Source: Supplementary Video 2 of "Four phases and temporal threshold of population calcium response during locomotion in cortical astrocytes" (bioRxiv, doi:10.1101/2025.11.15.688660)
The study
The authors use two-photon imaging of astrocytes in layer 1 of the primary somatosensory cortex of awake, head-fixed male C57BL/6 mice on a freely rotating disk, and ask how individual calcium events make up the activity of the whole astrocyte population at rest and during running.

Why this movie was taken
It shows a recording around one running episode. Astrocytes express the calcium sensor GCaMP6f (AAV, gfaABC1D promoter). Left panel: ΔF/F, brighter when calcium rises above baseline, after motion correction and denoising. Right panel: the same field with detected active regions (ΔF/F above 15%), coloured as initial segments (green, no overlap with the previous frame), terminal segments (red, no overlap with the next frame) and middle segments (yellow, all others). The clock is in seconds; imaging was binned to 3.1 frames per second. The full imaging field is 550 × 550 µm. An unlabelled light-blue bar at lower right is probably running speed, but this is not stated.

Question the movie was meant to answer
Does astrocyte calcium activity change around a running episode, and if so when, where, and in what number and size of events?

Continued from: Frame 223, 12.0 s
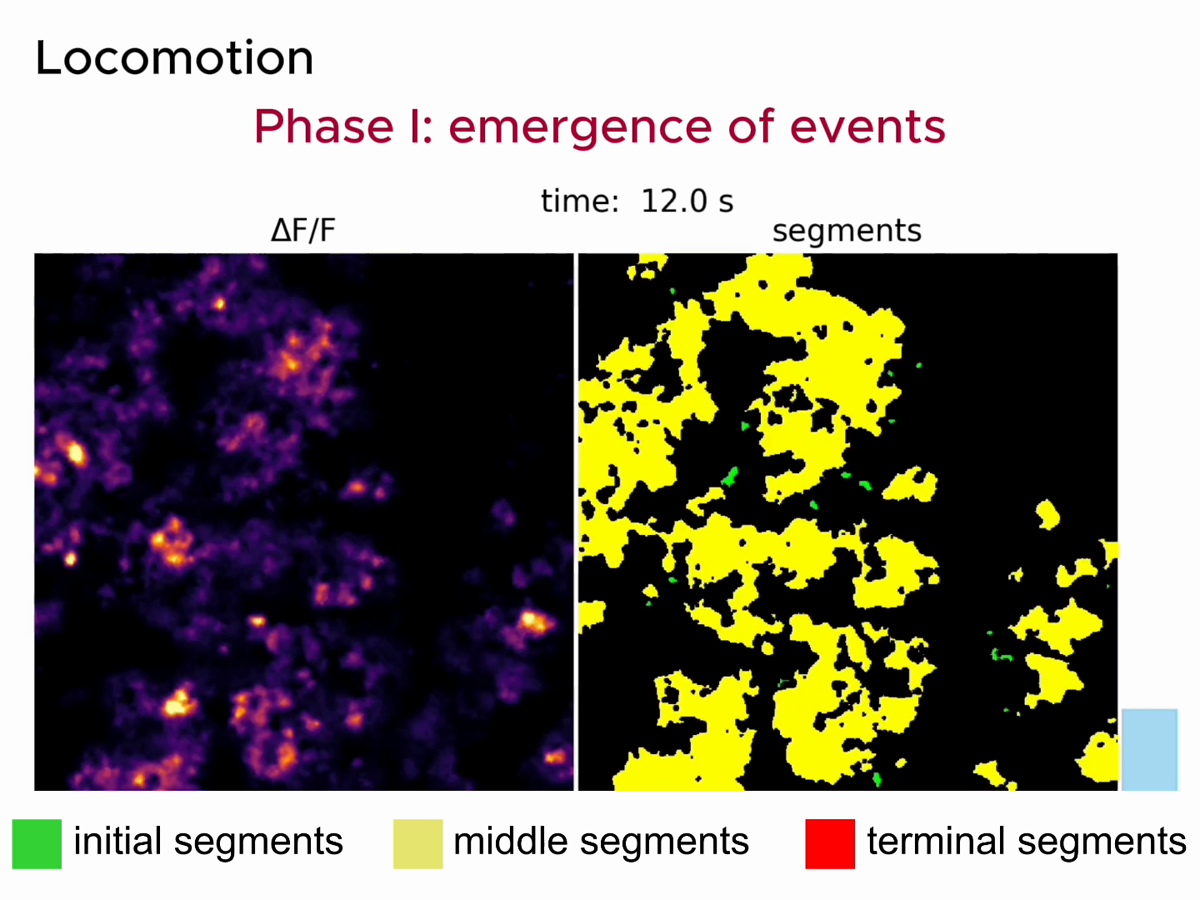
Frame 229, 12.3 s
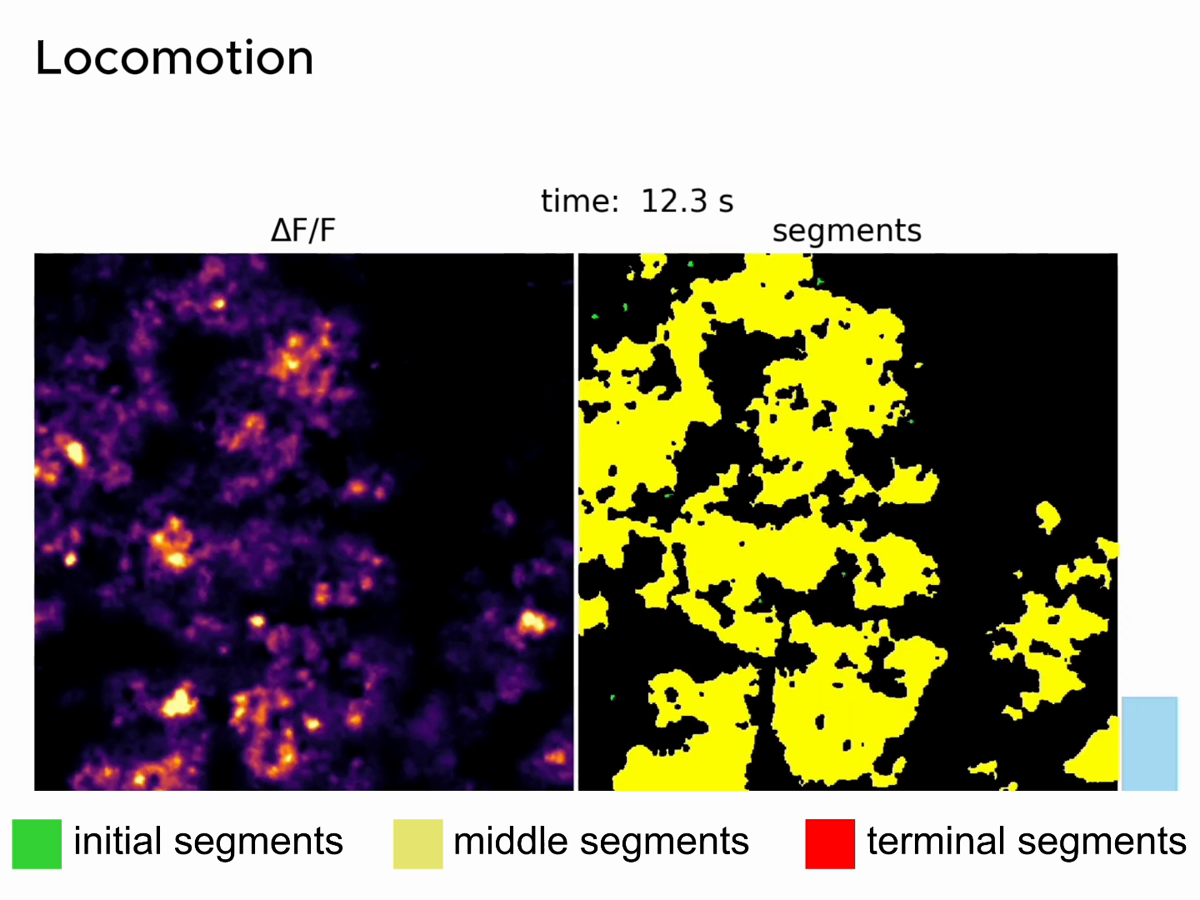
The astrocytes are now filling in and joining compartments more than opening new ones. Only about eight tiny starts and no clear endings remain, while active tissue grows to perhaps two-fifths of the field. Most starts seen at 12.0 s have been absorbed. Those between the upper network and a neighbouring patch now help bridge them, and the two main far-side patches have fused.

The lower network closes most of its internal gaps into a nearly solid area about 170 µm wide, several astrocyte territories across. Much of this infill is dim in ΔF/F, so it probably reflects modest calcium rises in fine processes lifting the remaining tissue past 15%, while a few compartments, including a new hot spot there, rise much higher.

A narrow silent cleft still separates this area from its neighbour, possibly a vessel or a territory border. The bar ticks up slightly, so its fall has stopped, too recently to explain this growth given the earlier lag of seconds.

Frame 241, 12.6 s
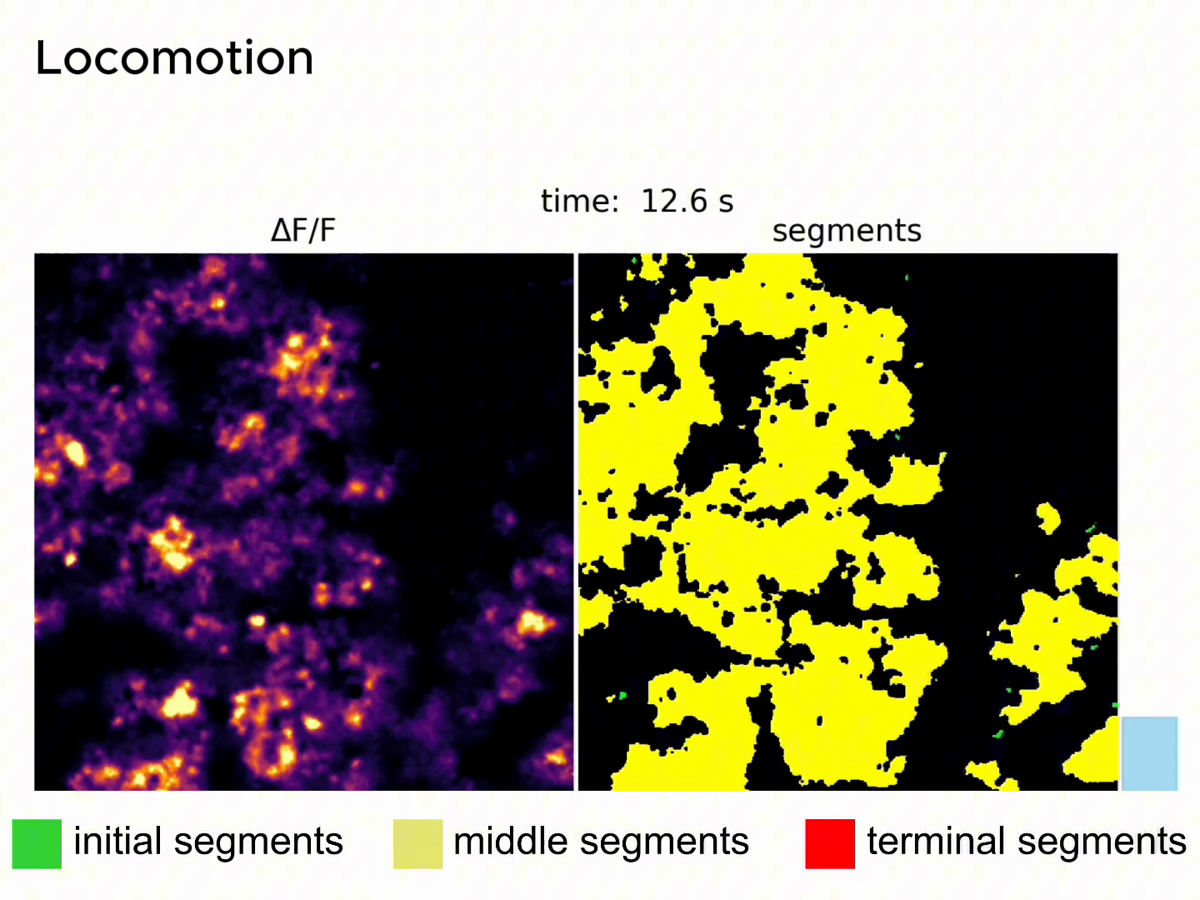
The astrocyte population is now joining its large active areas into one nearly continuous network. The upper and middle networks meet at several new points, and a thin bridge joins the two lower areas above their silent cleft. Most of the cleft stays below threshold, which fits a vessel or another unlabelled structure somewhat better than a complete border between territories.

Far-side astrocytes are catching up: the larger patch there fills most of its gaps into an area roughly 120 µm across, and some of the eight or so tiny starts lie around these patches. No clear endings are visible. The hot cores keep their positions, but calcium climbs throughout: tissue that was already active brightens by roughly a quarter in 0.3 s. Dim tissue crossing 15% is therefore part of a general rise, with the strongest release sites staying fixed.

The main network's edge facing the silent band barely moves. Low expression, low sensitivity or anatomy may limit it there, though 0.3 s is too short to exclude a slow wave. The bar dips again, so its uptick at 12.3 s was brief, while calcium activity continues to expand.

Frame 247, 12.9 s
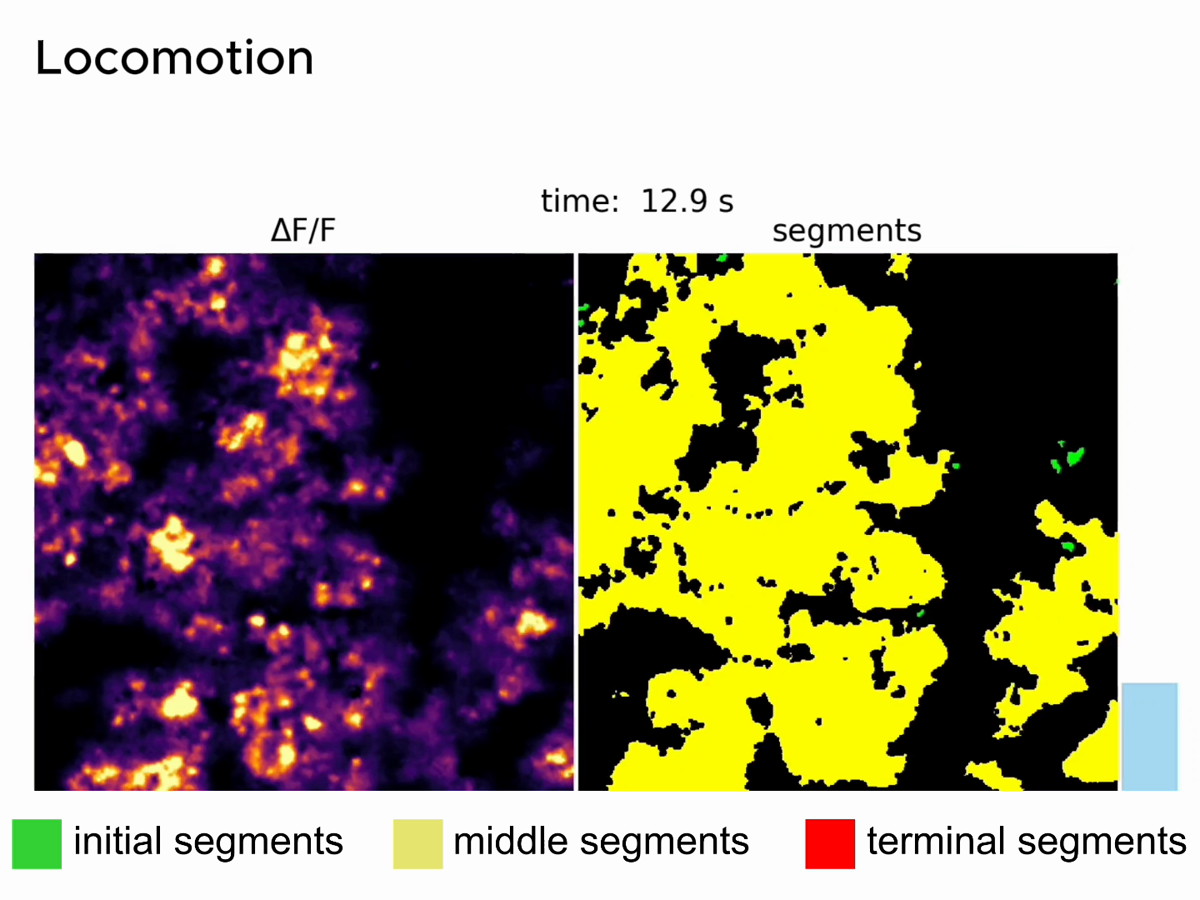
The astrocytes continue to consolidate into one network, as the upper and middle active areas fuse along most of their former boundary, leaving only a row of pinholes. About ten small starts and no endings are visible, so calcium is still rising overall. Several hot cores brighten in place while weaker surrounding tissue passes 15%, consistent with local store release under a shared drive.

The cleft between the lower areas is now bridged partway along and shrinks to two remnants. This weakens my vessel reading: late-responding processes fit better, though processes over a vessel or out-of-focus signal remain possible. The larger hollows persist.

Far-side astrocytes join their patches along the field edge and absorb the isolated spot. A separate cluster about 30 µm wide starts some 40 µm beyond, so part of that quiet tissue can respond, merely later. The silent band itself holds. The bar rises by about half, too recently to explain this growth if the lag is seconds.

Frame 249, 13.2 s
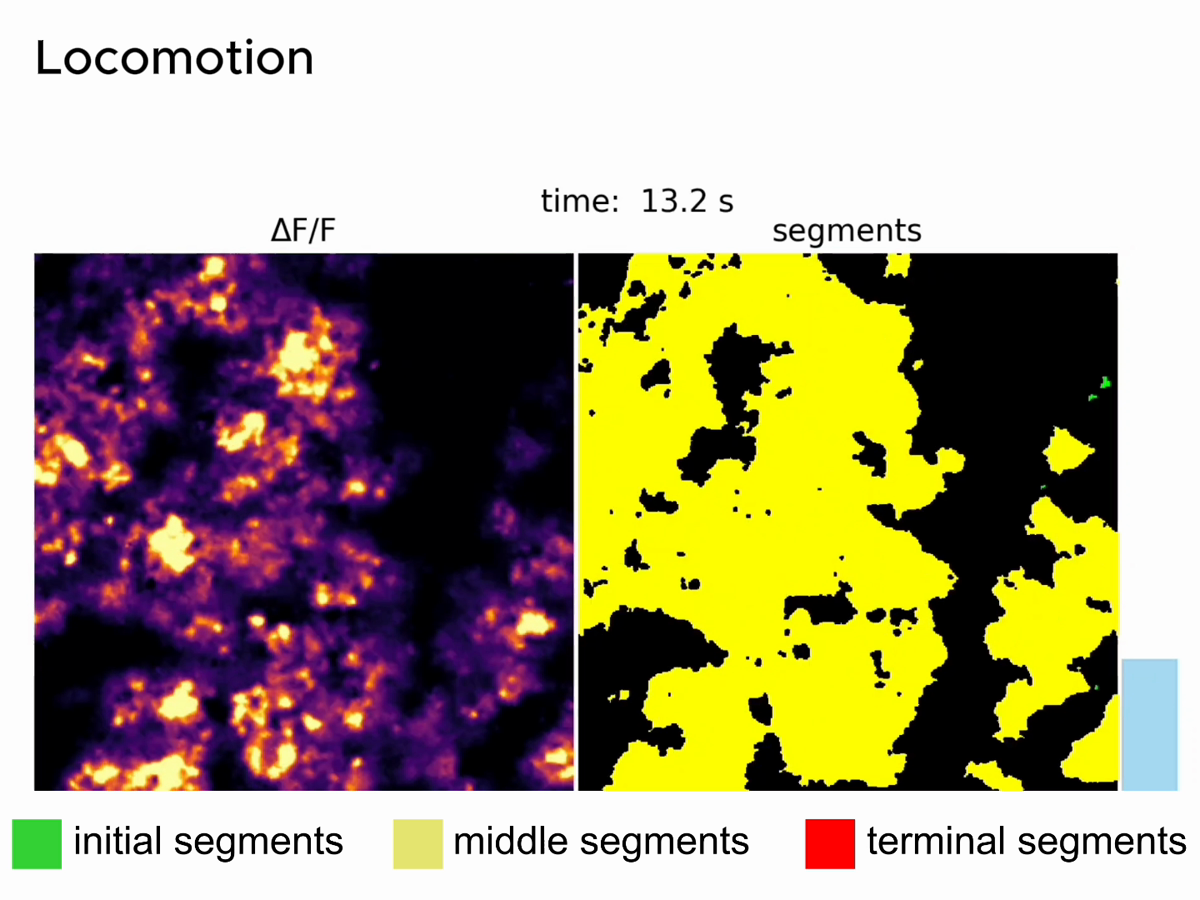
The astrocyte response is close to filling the main network, and recruitment is moving to the far side. In the main network, calcium in the remaining quiet processes crosses 15%. The former boundary between the upper and middle areas is down to a few pinholes, and the gap between the middle and lower areas is sealed at its outer end. Calcium also climbs inside tissue already active, and the area at the brightest display level nearly doubles.

Only two starts, both on the far side, and no endings are clearly visible. The 12.9 s far-side cluster was real: its pieces fuse into one patch about 50 µm long, and the two new sites start roughly 35 µm beyond its edge. These steps look directional, but such spacing over 0.3 s is faster than typical astrocyte waves, so a graded delay in responding to shared input probably fits better. The largest hollows shrink only slightly, suggesting weak sensitivity, weak expression or non-astrocytic structures. The bar rises about a fifth, perhaps renewed running, too recent to drive this.

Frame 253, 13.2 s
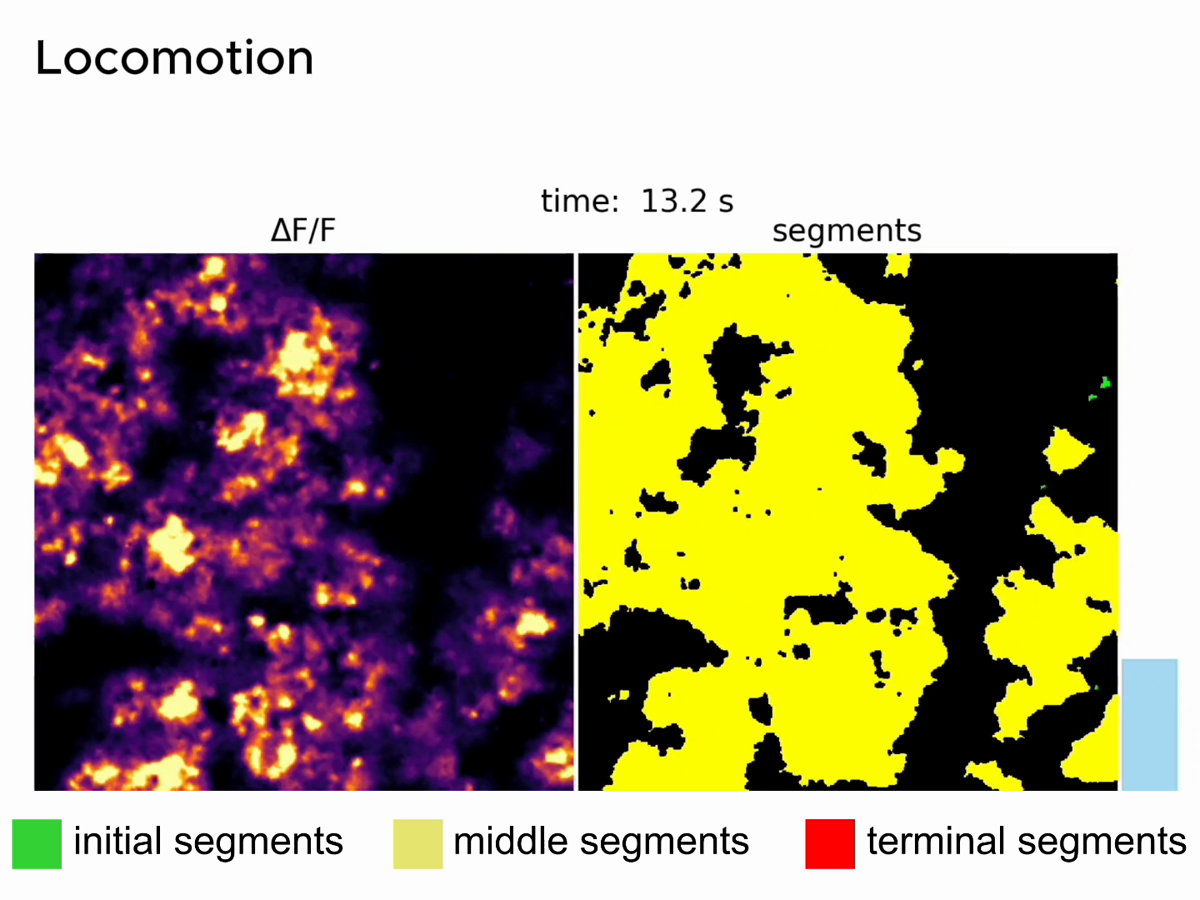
The astrocytes have not been followed any further: the clock stays at 13.2 s and the active regions and their calcium levels are unchanged, so this is the same recorded moment held on screen. It is not evidence of a calcium plateau, and it cannot show whether recruitment has peaked.

The held moment does show how uneven the response is inside the fused network. Calcium is high only in scattered cores, including one on the far side, while most of the tissue joining them is just modestly elevated. The large area therefore reflects widespread weak activation around probable strong release sites, not uniformly high calcium in every cell. In the lower network, the loop first seen at 11.0 s is still a bright ring, about 50 µm across, around a dimmer interior. That interior has been above 15% since 11.6 s and has risen alongside the ring to roughly 60% of its brightness. It may be a core recruited late and still catching up, or endfeet around a vessel with out-of-focus signal inside; this moment cannot separate them.

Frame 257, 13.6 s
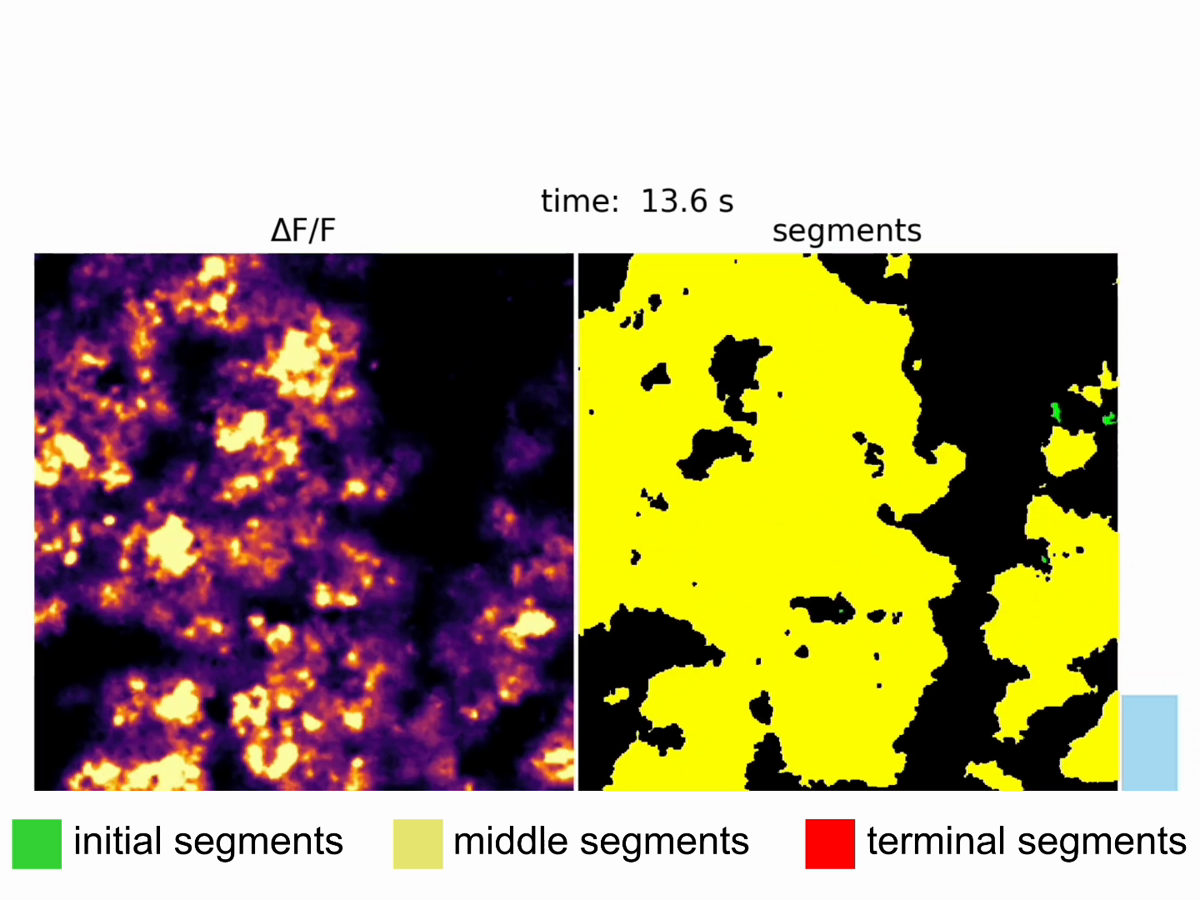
The astrocytes are still adding calcium, but the main network is nearly saturated in area, so its growth is mostly infill. In its upper corner, much of a cluster of gaps roughly 100 µm across fills within one step. The patchy zone crosses 15% together, which fits already elevated fine processes being lifted by a shared drive better than a front passing through. Calcium rises more than area does: tissue that was already active brightens by about a quarter in 0.3 s, and the brightest zones widen around the hot cores. Their centres look uniformly bright, probably at the display ceiling, so whether release inside them has peaked is hidden.

On the far side, the two starts from 13.2 s survive and merge, and two new ones appear near the roughly 50 µm patch, so late recruitment continues. Only about four tiny starts and no endings are visible.

The largest enclosed hollow, which had two lobes and spanned about 175 µm, is cut in two, suggesting that its margin contains late or weak responders. The silent band and lower hollow largely hold. The bar drops about a quarter but stays above zero, so the vanished locomotion label need not mean that running has stopped.

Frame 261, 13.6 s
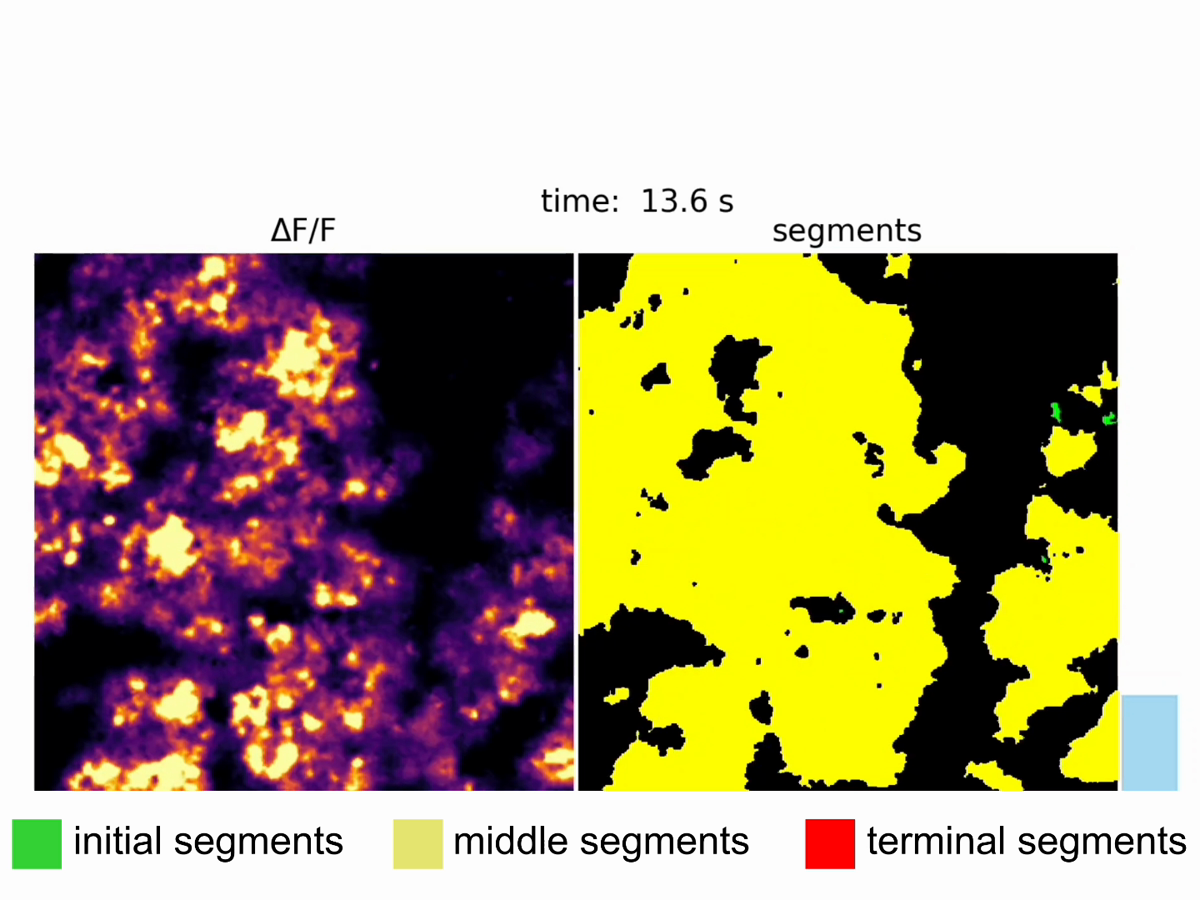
The astrocytes have not been followed any further: the clock stays at 13.6 s and calcium, active regions and bar are unchanged, so this is the same recorded moment held on screen, not a calcium plateau.

At this moment the main network and the far-side astrocytes remain separate, with a silent strip only about 30 µm wide at its narrowest, less than one typical astrocyte territory. Far-side tissue is thus active without a continuous suprathreshold path across the strip in this plane, which fits shared input better than a wave crossing it, although links through other depths or nearby field edges cannot be excluded.

The hottest cores are at the top of the display range, over roughly 4% of the field, so a further rise or an early decline inside them stays hidden. Only when the recording advances can growth and decay be told apart, and then mainly from tissue around the cores.

